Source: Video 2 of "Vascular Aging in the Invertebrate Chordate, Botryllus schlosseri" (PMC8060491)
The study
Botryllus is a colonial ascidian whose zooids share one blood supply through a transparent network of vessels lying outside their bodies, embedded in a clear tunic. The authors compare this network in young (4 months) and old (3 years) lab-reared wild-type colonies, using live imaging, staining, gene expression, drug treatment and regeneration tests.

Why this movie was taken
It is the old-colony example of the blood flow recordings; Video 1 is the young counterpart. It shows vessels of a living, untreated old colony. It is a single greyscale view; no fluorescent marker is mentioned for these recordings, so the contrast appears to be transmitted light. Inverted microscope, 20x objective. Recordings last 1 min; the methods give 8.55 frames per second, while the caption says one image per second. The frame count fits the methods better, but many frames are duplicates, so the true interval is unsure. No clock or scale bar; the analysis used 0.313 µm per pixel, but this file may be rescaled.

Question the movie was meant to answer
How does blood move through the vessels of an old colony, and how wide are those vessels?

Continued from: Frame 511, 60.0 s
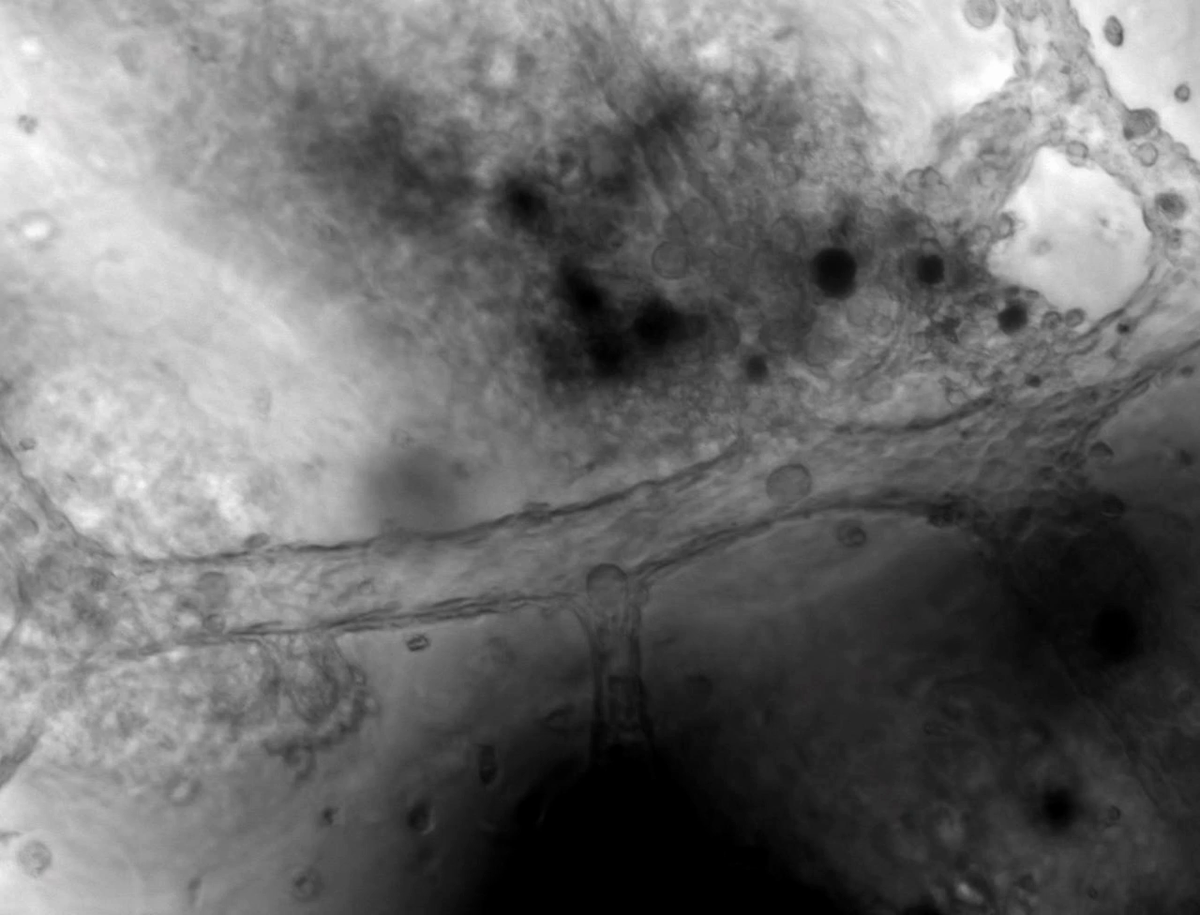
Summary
The colony drives blood through shared extracorporeal vessels, known from other work to be simple epithelial tubes (PMC3988187) supplied by reversing zooid hearts and contractile ampullae. Neither pump is in view. Blood first moved haltingly from the granular junction toward the island junction (0–10 s). From about 10 s it reversed on the granular side of the side branch while still creeping toward the island on the other side, with hemocytes emerging from the branch between them. Backflow filled the whole trunk from 22–24 s, ran strongly until about 31.5 s, and pulsed once more at 34.5–35.6 s. A second reversal from 37.2 s carried cells toward the island until about 48 s. A third, toward the granular junction, began at 54–56 s and was still running at 60 s.

The trunk also changed width slowly: it narrowed by about 8% over 25 s, nearly reopened by 43 s, then narrowed to about 16% below its starting width. One cell stayed at the side-branch mouth throughout, while two others were held there only briefly.

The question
The movie largely answers it for this one field. Blood moved in pulses and changed direction three times. The dense cell, probably a pigment cell or loaded phagocyte, crossed nine vessel widths in 2.8 s (38.6–41.4 s), about 90 µm per second; smaller hemocytes reached about 140–165 µm per second during the backflow. Cells advance in every frame, so the timing follows the roughly 8.5 frames per second of the methods rather than the caption.

The trunk measured about 29 µm at the start, 27 µm at 25 s, 28 µm at 43 s and 24 µm at 60 s, if 0.313 µm per pixel holds for this file; the side branch is about half as wide. A single frame therefore misstates vessel width by up to a sixth. Video 1, the young colony, shows wider vessels in its field (about 36–58 µm on the same assumption), but its flow is also pulsed and reverses within the minute, and its vessels also narrow near the end. Reversals and slow narrowing are thus not peculiar to the old colony, and one field per age cannot show an effect of age on width.

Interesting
The side branch exchanges blood both ways despite the cell lodged in its mouth. Hemocytes came out of it at 5–7 and 13–15 s, and another appeared at its lip at about 19 s; at 43–47 s trunk flow dropped by about half past it, and two cells stopped at its mouth. I am confident of the outflow and fairly confident of the inflow. The lodged cell bulged out with outflow and sank with inflow, so it may report the branch's pressure. Tracer beads would test branch flow; blocking integrins would test adhesion.

The slow narrowing and reopening is clear, but its cause is not. Ampullae elsewhere contract in synchrony about every 80–90 s and make the whole colony pulsate (PMC9720745), and dark masses in the thick tissue moved toward the island until about 40 s and then back, which would fit one slow contraction. Passive emptying between pushes is the alternative. Longer recordings of walls, ampullae and flow together would decide.

Three reversals in a minute are frequent beside tunicate hearts, which typically reverse every one to three minutes or longer (PMC5160921), so several pumps probably compete; this remains a guess. Isolating vessels from some zooids would test it. A pigmented body in the thick tissue also moved nearly two of its diameters toward the island, fastest after 36 s. At nearly 1 µm per second this is quick for crawling, so moving fluid or tissue may carry it; focal stacks could tell.

